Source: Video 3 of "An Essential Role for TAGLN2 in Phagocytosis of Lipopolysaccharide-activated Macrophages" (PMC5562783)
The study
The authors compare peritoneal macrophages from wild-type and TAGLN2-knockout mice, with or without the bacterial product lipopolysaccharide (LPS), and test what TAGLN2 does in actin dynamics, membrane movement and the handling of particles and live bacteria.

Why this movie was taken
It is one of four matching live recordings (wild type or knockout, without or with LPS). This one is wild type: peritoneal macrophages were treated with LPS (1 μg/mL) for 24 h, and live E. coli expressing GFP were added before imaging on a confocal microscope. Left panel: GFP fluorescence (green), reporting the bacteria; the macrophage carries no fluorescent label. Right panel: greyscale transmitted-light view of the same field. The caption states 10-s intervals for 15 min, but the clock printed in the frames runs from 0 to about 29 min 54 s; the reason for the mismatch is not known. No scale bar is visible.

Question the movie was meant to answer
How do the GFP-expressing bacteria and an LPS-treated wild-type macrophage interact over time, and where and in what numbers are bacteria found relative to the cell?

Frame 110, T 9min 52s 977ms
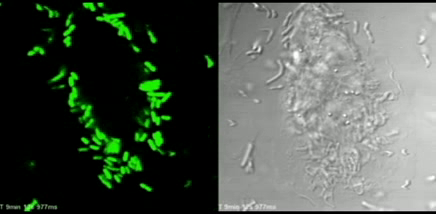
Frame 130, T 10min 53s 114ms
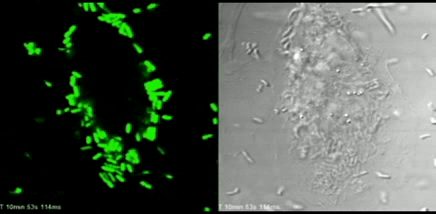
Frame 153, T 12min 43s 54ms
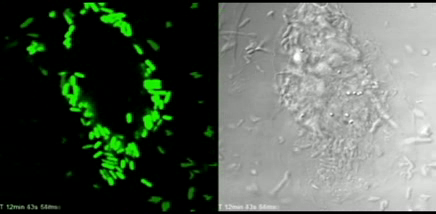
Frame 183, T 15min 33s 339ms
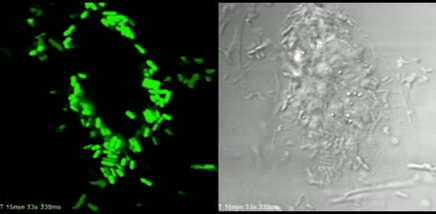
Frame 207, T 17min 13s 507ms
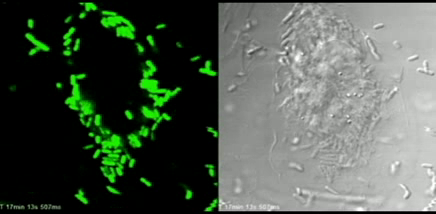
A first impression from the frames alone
One bacterium crosses the ring's inner boundary, stops among refractile bodies and fades in place over about 9 min. Seen: the rod advances about three to four of its own lengths by about frame 164, then only pivots. From about frame 252 it dims and looks thinner, while adjacent ring rods and an isolated dim rod outside the lower group keep their signal. While inside the boundary it is as sharp as the ring rods, whereas other GFP on the inner side is blurred. Inference: it probably lies near the ring's focal plane, within or beneath the thin cell, rather than high on the dorsal surface. Fading of one rod then fits GFP loss in a phagosome, but also death, tilt or a slow depth change. This is the movie's best single-bacterium candidate for uptake.

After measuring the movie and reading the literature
One bacterium moves inside macrophage outline and dims
In one movie, one glowing bacterium moves from a macrophage's edge to a spot inside its outline and later loses about two thirds of its displayed glow over nine minutes, but whether it was swallowed, died or slipped out of focus cannot be told.

The tests that would decide the biology cannot be run on this material: there is no z-stack, membrane label, outside-only antibody, second bacterial marker or viability marker. What follows is one rod, in one cell, in one movie.

The movement and dimming are real in the pixels. The rod leaves the lower bacterial group around frames 101-107, advances about 47 pixels, some four displayed rod lengths, and arrests by about frame 166. Its later drift follows the cell's granule row, and it overlaps a granule that was there first. Its displayed GFP then falls to about 30% of its earlier level between clock 21:03 and 29:54.

Several measurements weaken the first reading. The one unsaturated control rod does not keep its signal; it falls to about 79% in the same window. One of six persistent isolated rods fades strongly, but only two of the five comparison rods lasted to the end of the fade, and one of those is saturated. The rod's own plateau is saturated, so when the loss began, and how large it truly was, are unknown. The trace also rebounds briefly near frame 343. The reported thinning is what a dimming object shows under a saturating colour scale.

In favour of genuine signal loss, a clipped-capsule fit shows no broadening and a kept length until the last few minutes. That makes tilt unlikely and defocus somewhat less likely. But the fit has no clean defocus standard, and a neighbouring ring position dimmed and recovered without obvious widening (identity uncertain). I put genuine GFP loss at about 50%, with uptake at about 38%, and departure from the optical section at about 42%. A sharp image in one plane does not place the rod inside the cell.

Three companion movies gave no clear repeat, with few usable rods and none in KO without LPS; one dim, jumping KO+LPS track was left unresolved. Nothing follows about LPS or TAGLN2.

The paper's Fig. 2d prints this rod, bright, at 900 s; the panel matches clock 15:03 by eye. The fade comes after that endpoint and is not mentioned in the passages read.

The nearest paper opened times fluorescence extinction of single ingested bacteria in Dictyostelium; GFP quenching in neutrophils and shortened EGFP-E. coli lifetime in macrophages are also known. A possibly closer macrophage study could not be opened. At most this is one unproven example of a known kind.

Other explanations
1. Slow departure of the rod from the optical section (about 42%). For: single plane, shared 20% control loss, partial rebound near frame 343, neighbour position that dims and recovers. Against: no broadening; retained length; granule-row DIC contrast stays high (weak test).
2. Extracellular death or leakage above or below the cell (about 12%, inside the 50% for genuine GFP loss). Not testable here.
3. Photobleaching as sole cause (under 5%). For: control loses about 20%. Against: loss is far larger in this rod. The rod's flat plateau is weak counter-evidence because it is saturated.
4. Tilt to end-on (about 3%). Against: fitted length kept until late.
5. Playback, tracking or display artefact (about 2%). The apparent thinning IS at least partly a display effect. Against for the fade itself: isolated rod found in 235 of 238 frames from 122 to 359.

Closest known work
Nearest: PMC8545105 (opened; passages). Individual GFP bacteria, including E. coli, are timed from ingestion to fluorescence extinction in Dictyostelium, at least 30 events per experiment, as a killing proxy. Same: single-bacterium fade. Differs: amoeba, ingestion seen, many events. What is left as new here: only one example in an LPS-treated mouse peritoneal macrophage, with ingestion unproven.
PMC9900177 (opened): S. aureus GFP quenched in neutrophils in a ROS-dependent way, with a stable second dye; the control missing here.
PMC5238435 (opened): EGFP-E. coli in RAW264.7 macrophages, mean lifetime 3 to 2 ns over 5-180 min; population lifetime, not single-rod intensity.
PMC3791455 (opened): macrophage filopodia and lamellipodia lift surface-bound E. coli; capture only in the passages read.
PMC8065053 (opened): GFP-E. coli uptake by kidney intercalated cells; no single-rod decay in the passages read.
PMC7677711 (Riazanski 2020): cited in PMC8545105; could not be opened, so a closer macrophage precedent may exist.

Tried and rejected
DIC averaging to see whether the bacterial body outlasts its GFP: inconclusive, since a refractile body overlaps the rod and the 'left' alignment mark jumped. Granule tracks 'upper' and 'lower' merged by about frame 248, so only the 'row' is used for co-motion. Second control at (144,181) lost by merging at about frame 300. Left-flank blurred GFP offered no isolated rod to fit as a defocus standard, so the width test has no clean positive control. The idea that the clock is wrong was rejected. My earlier statements that the fade is monotonic and that the rod waits about 7 min at full GFP are withdrawn: the trace rebounds near frame 343 and the plateau is saturated.

